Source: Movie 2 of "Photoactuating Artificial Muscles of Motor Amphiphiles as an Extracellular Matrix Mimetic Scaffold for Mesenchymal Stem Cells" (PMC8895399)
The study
The authors make noodle-like strings ("artificial muscles") from light-responsive molecular motor amphiphiles aligned in calcium chloride solution. They test them as extracellular matrix-like scaffolds for human bone marrow-derived mesenchymal stem cells (hBM-MSCs).

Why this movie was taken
It follows one string made of MAC1, the amphiphile with carboxylate end groups, with hBM-MSCs attached to its surface, during irradiation with 365 nm light (the text refers to up to 60 s). Left panel: ordinary digital movie of the whole string. Right panel: fluorescence microscopy of the string, recorded at the same time; green is calcein-AM, which stains live cells. A label says playback is at 2x speed. No clock or scale bar is visible in the frames supplied; the exact frame interval is not given.

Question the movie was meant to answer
Does a string carrying attached cells change shape or position under 365 nm light, and if so how, and what is seen of the stained cells meanwhile?

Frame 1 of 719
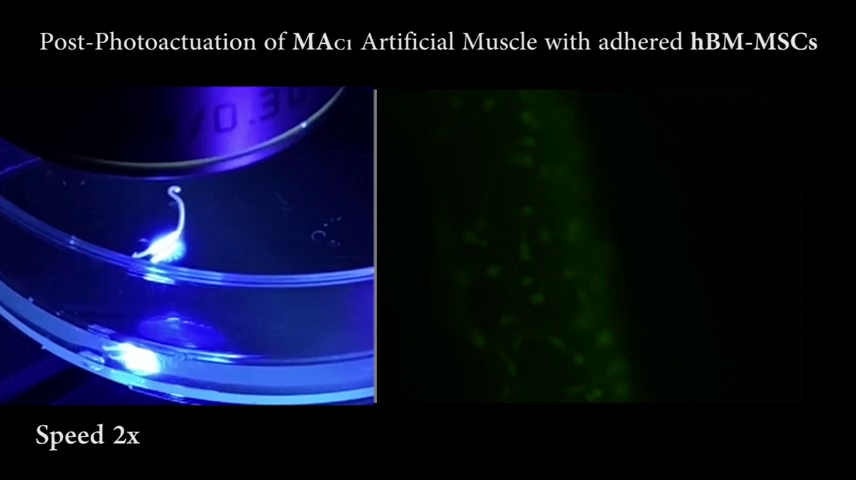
The living part of this system is a population of human bone marrow stromal cells attached to a soft string of MAC1. This amphiphile assembles into aligned nanofibres, probably held together by calcium bridging its carboxylate end groups. MSCs normally grip a matrix through integrins and pull on it with actomyosin, but any fast bending here should come from the scaffold. In related motor strings, 365 nm light isomerises the motor core into a bulkier form, and this loosens the packing on the lit side and bends the string toward the light. The experiment asks whether a cell-laden string still does this, and whether the cells stay attached and keep their dye.

At the start, the string is a slender body with a hooked free tip and a brightly lit base near the dish wall. Its curvature can't yet be credited to light, since no earlier shape is shown and the title says "post-photoactuation".

Calcein marks many separate cells along the string, some elongated and others compact, so these cells have active esterases and membranes intact enough to hold the dye. The elongated ones are probably spread on the scaffold. The haze toward the string's edge probably comes from out-of-focus cells on its curved surface, or from the scaffold itself. The medium beside it holds no evident stained cells.

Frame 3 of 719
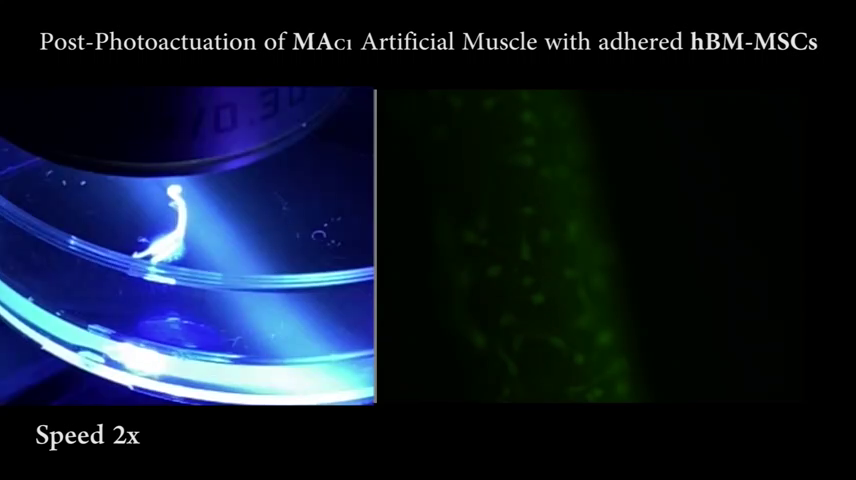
The string has just come under a second beam and has not yet answered with movement. A broad shaft of light now crosses the medium behind and below the objective, and the string glows along its whole length instead of mainly at the base. Its neck keeps the same curve and its base the same place. The tip hook looks filled in, but glare could do that, so I would not call it coiling.

The new shaft is probably the 365 nm lamp that should drive the motors. Calcein-stained cells were already visible before it arrived, when only the base beneath the objective was lit, so that fixed spot is probably the microscope's own excitation light. It also suggests that the magnified cells sit on this lower part of the string.

The cells keep their positions, outlines and dye, and only the haze around them brightens slightly, so the lamp probably adds little to the calcein signal itself. With the scaffold beneath them still, this shows only that they start attached and with intact membranes; it does not yet test whether they tolerate bending.

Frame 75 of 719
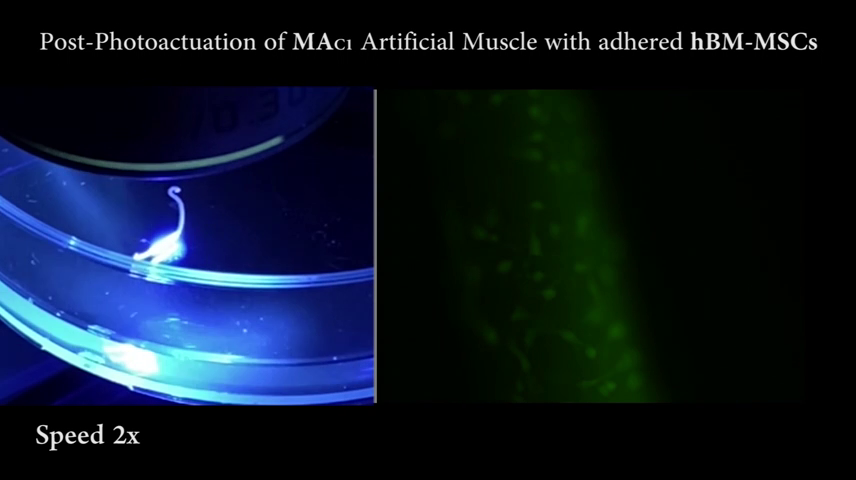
The string begins a small turn with its cells aboard, then almost stops as the lamp is swung away. The stained cells and the string's edge move together by about a cell width, but cells at the lower end of the view travel roughly 40% farther than those at the top. The segment has therefore tilted by about one degree, which stage drift or uniform flow alone would not produce. Neighbours keep their spacing, so the cells ride on the scaffold; independently crawling MSCs would scatter and normally take far longer.

The shaft of light first moves across the string, then fades from it late in this interval while the spot at the base stays lit. Cell movement falls to about a tenth of its earlier pace in the same stretch. This suits motors that must keep absorbing 365 nm light to loosen the nanofibre packing, although a single pause could have another cause. The tip's open hook is clear again, so its earlier filled look was glare.

Calcein and the background haze dim together, then recover. Dye lost through damaged membranes would not return, so illumination or exposure probably changed, and the cells still hold their dye.

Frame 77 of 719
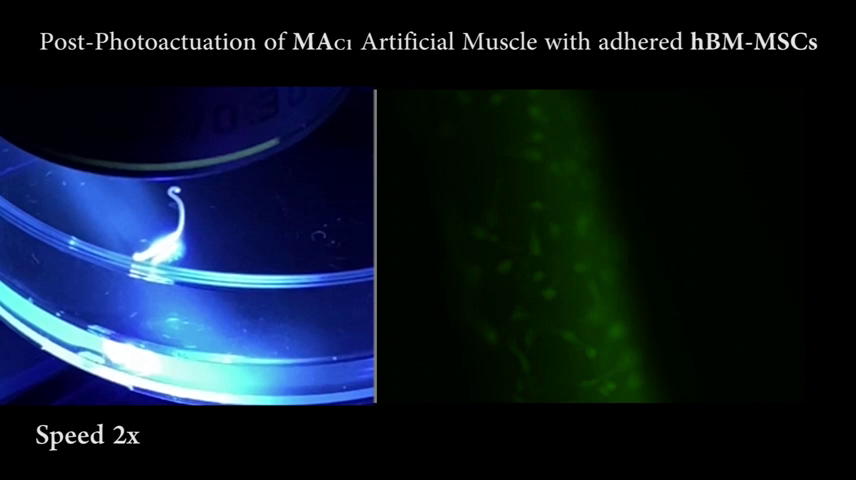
The string and its cells hold still here while the lamp swings back. The shaft of light returns across the medium and brightens around the base, yet the neck keeps its curve, the tip its open hook and the base its anchorage. This stillness continues the pause that set in once the shaft had left the string, and the returning light has not yet restarted the motion. A delay would be expected if enough motors must isomerise before the nanofibre packing loosens, but two frames are too short to measure one.

The calcein-stained cells keep their positions, shapes and spacing, including the elongated ones near the string's edge, and their own brightness hardly changes although the haze rises a little. The shaft therefore adds little to calcein excitation, which favours an actuating lamp being re-aimed over the microscope's own beam. The retained dye shows that the cell membranes are still intact, and the small earlier turn is too mild to test attachment.

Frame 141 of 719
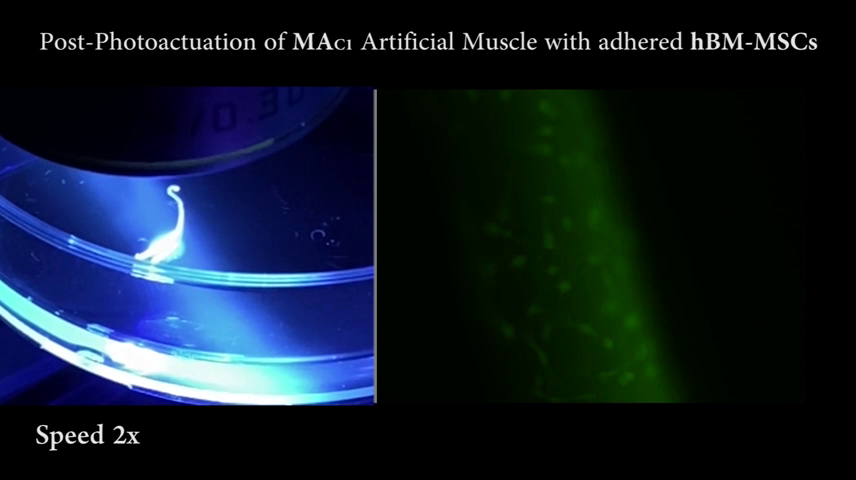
The string starts turning again after the lamp returns, and faster than before, with its cells carried along. For roughly the first ten frames it stays almost still under the restored light. The stained cells and the string's edge then pick up speed toward the cell-free medium, passing their earlier pace. Cells at the lower end of the fluorescence view travel over half again as far as those at the upper end, a tilt of about two degrees. Stage drift would move them all equally. Pausing without the lamp and restarting after it favours a light-driven turn: motors would need a little time to isomerise and loosen the nanofibre packing.

In the whole-string view the neck and hook barely change. The slender foot at the lower end may have drawn in very slightly, so the deformation is still small and mainly visible at cell scale. The direction of bending relative to the lamp can't be judged without knowing how the two views are oriented.

Neighbouring cells keep their arrangement and calcein as the surface moves, so they remain attached with intact membranes under this mild movement.

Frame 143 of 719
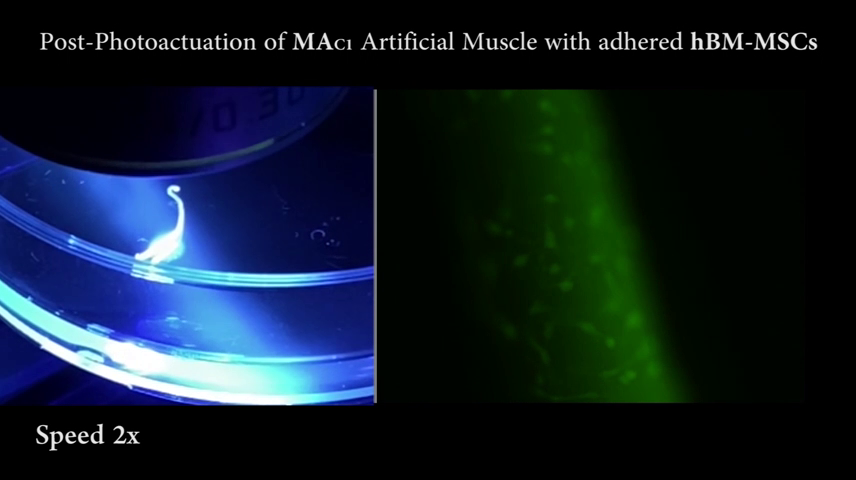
The string keeps turning through this short step rather than pausing. Calcein-stained cells shift by only about a sixth of a cell width, but that is at least as fast as the preceding pace, in the same direction, and again slightly farther at the lower end. So little time gives the neck, hook and foot no visible change, and motors isomerising under the steady shaft would go on loosening the nanofibre packing at this rate.

Calcein and the haze around the cells brighten together, the haze more strongly. Esterases could not release that much new dye in every cell at once, and the haze would not follow, so excitation, exposure or video encoding probably changed. The brightening is therefore not evidence of healthier cells. The same cells, including the elongated ones near the lower edge, keep their shapes, neighbours and dye, so they remain attached with intact membranes.

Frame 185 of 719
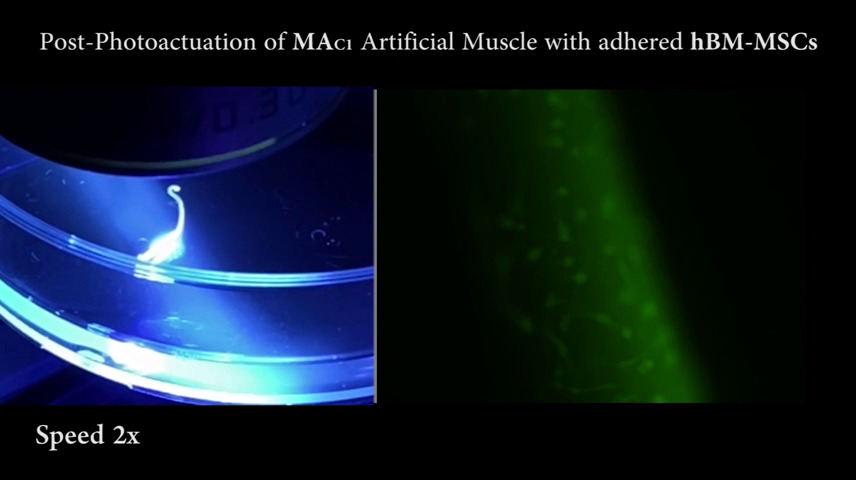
The string's turn speeds up and carries its cells with it. Calcein-stained cells advance toward the cell-free medium and also slide toward the upper end of the fluorescence view. Those at the lower end again travel over half again as far, so the edge tilts by about two more degrees, at a clearly higher rate than in the previous long interval.

This acceleration while the shaft stays on the string strengthens the case for photoactuation: isomerised motors would accumulate and progressively loosen the nanofibre packing. The whole-string view now adds weak support, because the slender foot at the lower end sits a little closer to the rest of the body, while the hook and neck keep their places. That suggests a bend in the lower part of the string rather than the whole string pivoting, though glare around the base hides its exact site.

Neighbouring cells, both compact and elongated, travel as a group with little change in spacing, and none visibly detaches. They are passengers on the scaffold, not crawling, and their retained calcein still indicates intact membranes. The slight overall dimming is within the lighting flicker.

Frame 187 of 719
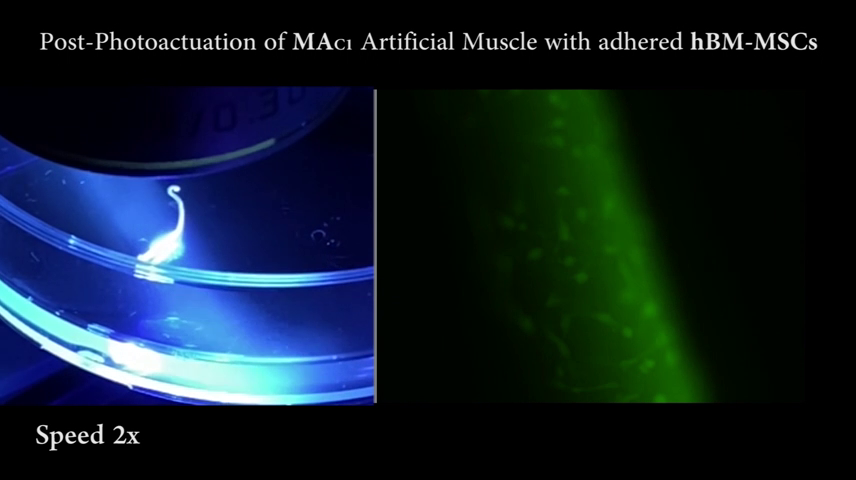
The string and its cells move on by less than a tenth of a cell width over these two frames, which matches the pace they already had. The step is too small to show whether the lower end again goes farther, so it neither adds to nor argues against the slow turn. The neck, hooked tip and foot keep their shape under the lit shaft, as expected when the nanofibre packing loosens only gradually.

Calcein-stained cells and the haze around them brighten together, reversing the slight dimming at frame 185, and the haze gains more than the cells do. Such a shared, rapid change is better explained by excitation, exposure or encoding flicker than by new dye release. Compact and elongated cells alike keep their outlines and neighbours, so they remain attached, and their retained dye indicates that their membranes are still intact.

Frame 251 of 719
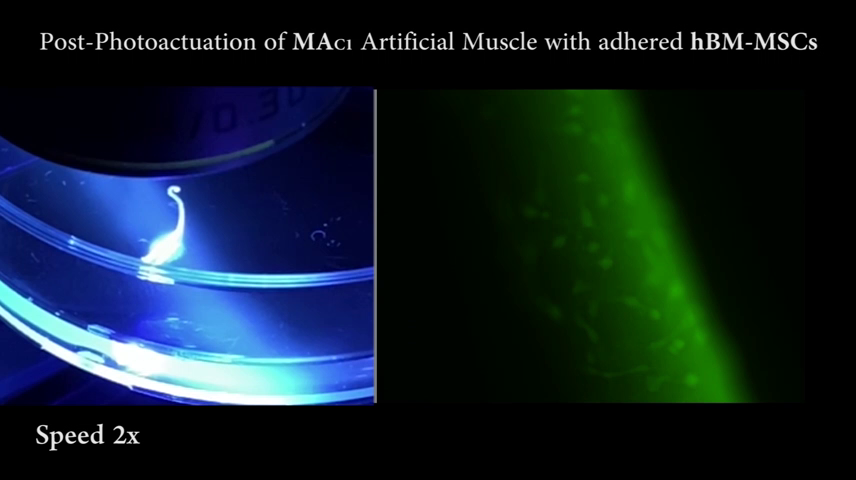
The string bends visibly near its lower end as its slow turn reaches a faster, steadier pace. In the whole-string view the slender foot, which used to point out to the side, draws in toward the body, while the hook and neck stay put. Every stained cell advances toward the cell-free medium and slides toward the upper end of the view. Cells at the lower end go about 40% farther, a turn of roughly three degrees. A whole string pivoting would have moved its tip as well, so a local bend in the lower part fits better.

The start is slightly sluggish, as the shaft of light briefly weakens, and the pace recovers once the beam is steady again. That is a smaller echo of the earlier stop when the lamp left the string, and it fits isomerised motors loosening the nanofibre packing, though the slowing is close to the limit of measurement.

The cells keep their neighbours and shapes, and a compact cell enters more fully from below. They remain attached and calcein-retaining while the haze along the string's edge grows; fainter elongated cells at the lower end are probably defocused as the surface moves.

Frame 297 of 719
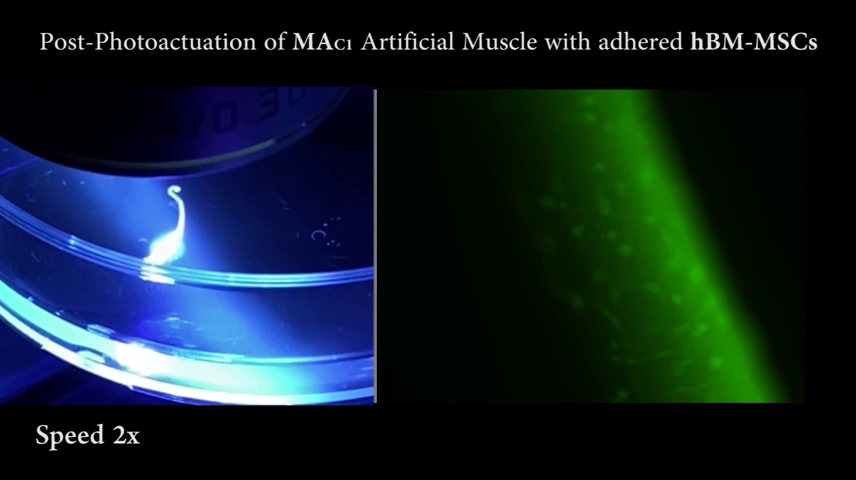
The string keeps bending near its lower end, at about the fastest steady pace so far. Its foot continues to fold inward and now merges with the rest of the body, while the hook and neck hold their places. Its cells again advance toward the cell-free medium and slide toward the upper end of the view. Cells at the lower end advance about 40% farther than those near the top, and cells near the edge slide farther lengthwise than those deeper on the string. Both differences fit a turn of some two and a half degrees by a nearly rigid stretch of scaffold.

The bend is therefore probably concentrated beside this field, where motors loosening the nanofibre packing would swing the imaged stretch around. Some shared drift may be added, but whole-string pivoting does not fit a fixed hook.

Neighbouring cells, including the long thin one at the lower end, keep their spacing and shape. They are carried but barely strained, so their continued attachment and calcein retention show tolerance of transport and light more than of strain. The haze around them keeps brightening relative to the cells.

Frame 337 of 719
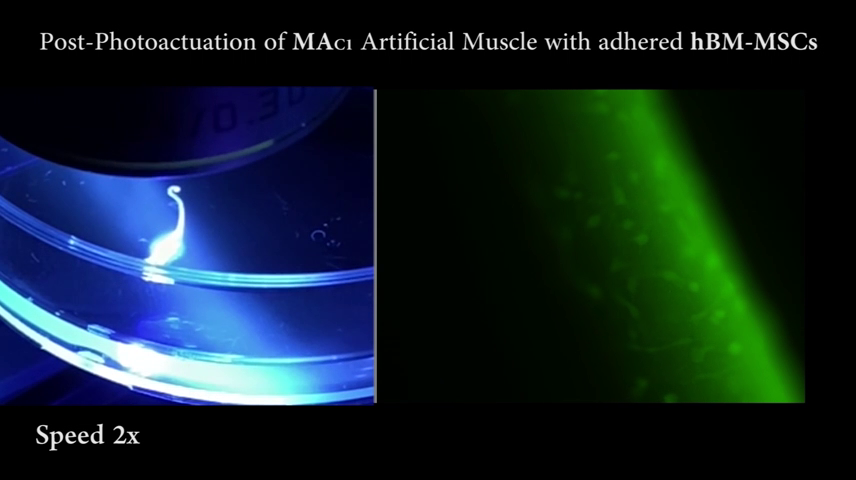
The string is still turning with its cells aboard, but the turn has begun to ease even though the cells travel almost as fast as before. Stained cells move about two cell widths toward the cell-free medium and the upper end of the view. Those at the lower end advance about a third farther than those at the top, a tilt of under two degrees. Its rate is roughly a fifth below the previous interval's. Loosening of the nanofibre packing would slow in this way as fewer unreacted motors remain in the lit part, though this is only the first hint.

The hook and neck stay in place, and the foot at the lower end, now merged with the body, draws in only slightly more. The bend therefore remains local to the lower part of the string.

Round and elongated MSCs keep their neighbours and dye, including the long thin cell, while another cell enters from below. They remain attached, with no visible strain-driven rounding or detachment.

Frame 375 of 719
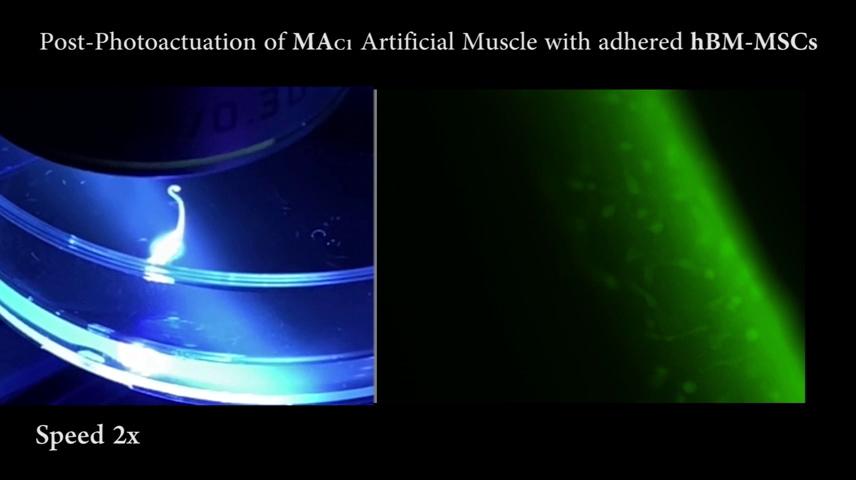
The string keeps turning and shifting, slightly more slowly in angle, with its MSCs aboard. Stained cells move about two cell widths toward the cell-free medium and the upper end of the view. Those at the lower end again advance about a third farther than those near the top, a tilt of about one and a half degrees. Cells far apart along the string keep their separation over this interval, so this stretch turns without clear lengthening or shortening, and the bend lies mainly elsewhere.

The whole-string view fits that: the hooked tip and neck hold still while the lower end keeps folding, now hanging beneath the body instead of pointing sideways. Several accumulated degrees of whole-string pivoting would have moved the tip noticeably, so a local bend, probably light-driven, explains both views better.

Compact cells, the bright close-set pair and the long thin cell keep their shapes, neighbours and calcein, while another compact cell is carried in from below. They remain attached and membrane-intact, but are still barely strained.

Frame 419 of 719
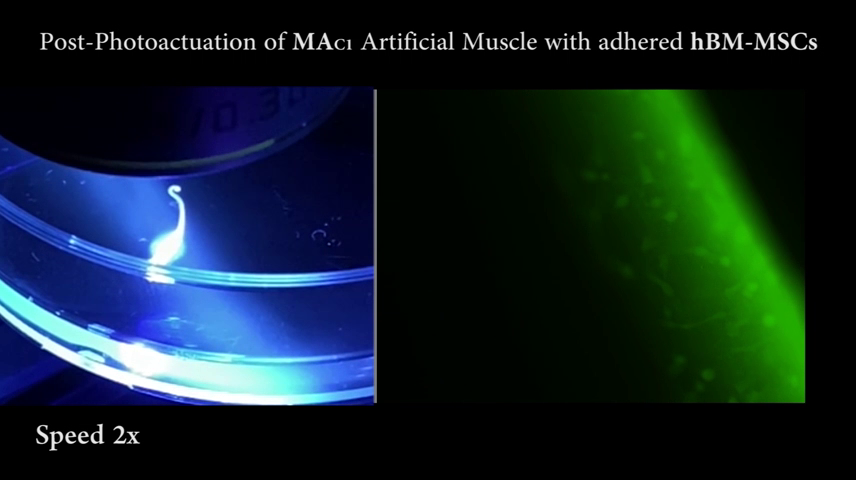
The string keeps turning, but its motion is now visibly slowing. Stained cells at the lower end move about a quarter farther toward the cell-free medium than those at the top, and the line joining widely separated cells tilts by about one and a half degrees. Both the travel and the turning rate are below their earlier peak. A light-driven process would slow like this if the motors in the lit layer were approaching their balance between isomers, or if the bent string resisted further bending. This stretch still moves as a nearly rigid piece, with the bend mainly outside the view.

The nearly preserved spacing also argues against the MSCs driving the motion: actomyosin traction strong enough to deform the scaffold locally would probably draw particular neighbours together. The folded lower end creeps a little farther under the body while the hook and neck hold still, as a local bend requires.

The close-set pair, the compact cells and the long thin cell keep their shapes and calcein. They remain attached and membrane-intact, with no visible rounding or detachment, but this is still transport with little strain.

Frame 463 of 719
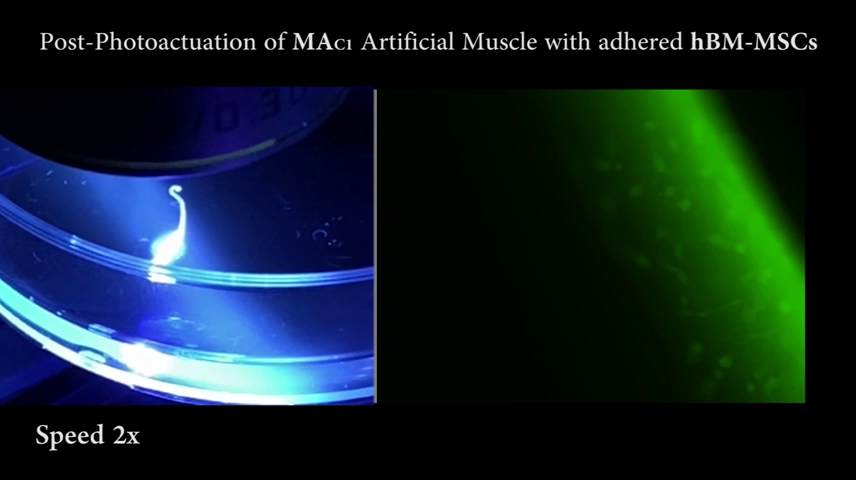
The string keeps turning and shifting at nearly the pace of the last interval, carrying its MSCs. Every stained cell moves toward the cell-free medium and the upper end of the view, with those at the lower end advancing about a quarter farther, a turn of roughly one and a half degrees. The whole-string view supports a bend near the lower end: the foot swings a little farther in under the body, while the hook and neck shift only about as much as the view itself. Motors loosening the nanofibre packing remain the likely source.

The close-set pair, the compact cells and the long thin cell keep their shapes, spacing and calcein, while elongated cells ride farther in from below. This retention speaks only to acute membrane damage. In other cells, near-UV injury through DNA lesions or oxidative stress can take hours to cause death, so the cells' longer-term tolerance of 365 nm light is not tested here.

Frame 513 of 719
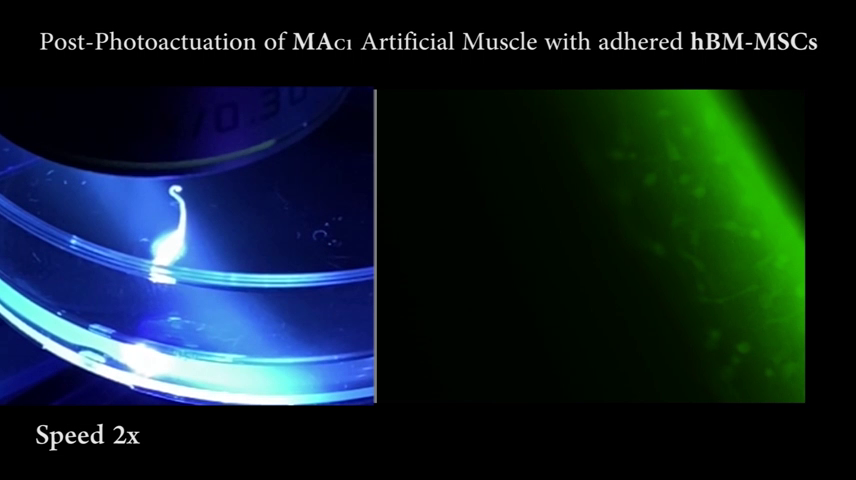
The string still turns and shifts with its MSCs aboard, but more slowly again, without stopping. Stained cells move toward the cell-free medium and the upper end of the view. Those at the lower end go about a fifth farther, so the small turn is shrinking relative to the shared shift. The foot has almost finished swinging in under the body, and the hook and neck hold still. A bend near the lower end that is losing speed fits this well. Motors in the lit layer may be running short of unreacted partners, or the bent scaffold may be resisting.

The close-set pair, the compact cells and the long thin cell keep their spacing, shapes and calcein, so the scaffold carries them without visible strain or acute membrane leakage. One elongated cell near the upper end now shows a clearer thin process. This is probably a slight change of focus as the surface moves, since MSC protrusions normally extend over minutes. A compact cell beside the string's edge reaches the limit of the view because it is carried there; it does not detach.

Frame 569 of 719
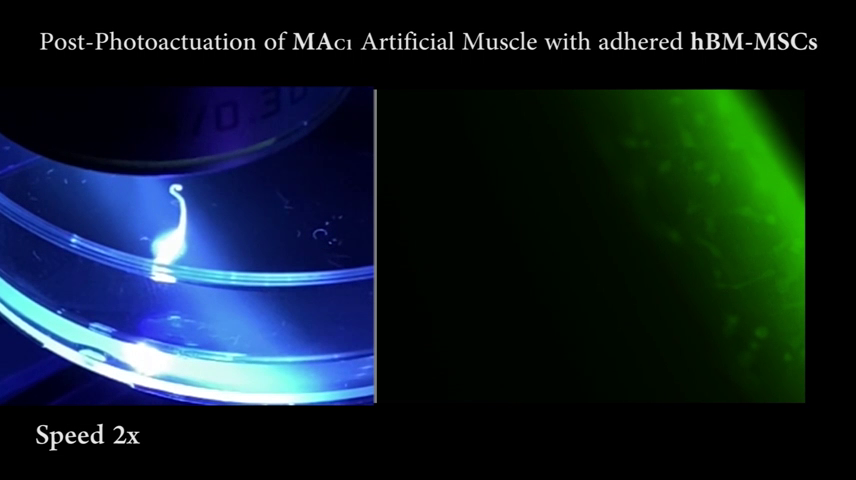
The string is still turning with its MSCs aboard, but it is clearly decelerating. Stained cells at the lower end go about a fifth farther toward the cell-free medium than those near the top. The line joining distant cells tilts by little more than a degree, at well under half the peak rate, with almost no change in length, so this stretch is again swung rather than stretched.

Isomerisation should slow as unreacted motors run out, and this decline is what that would look like. A dense string probably absorbs most 365 nm light near its surface, so slow penetration to fresh motors could explain why the motion tails off instead of stopping; mechanical resistance of the bent string could do the same. In the whole-string view the lower end has come to hang nearly straight beneath the body and hardly moves any more, while the hook and neck stay in place.

The close-set pair, compact cells and long thin cell keep their shapes, neighbours and calcein. They therefore remain attached and membrane-intact, but little strained.

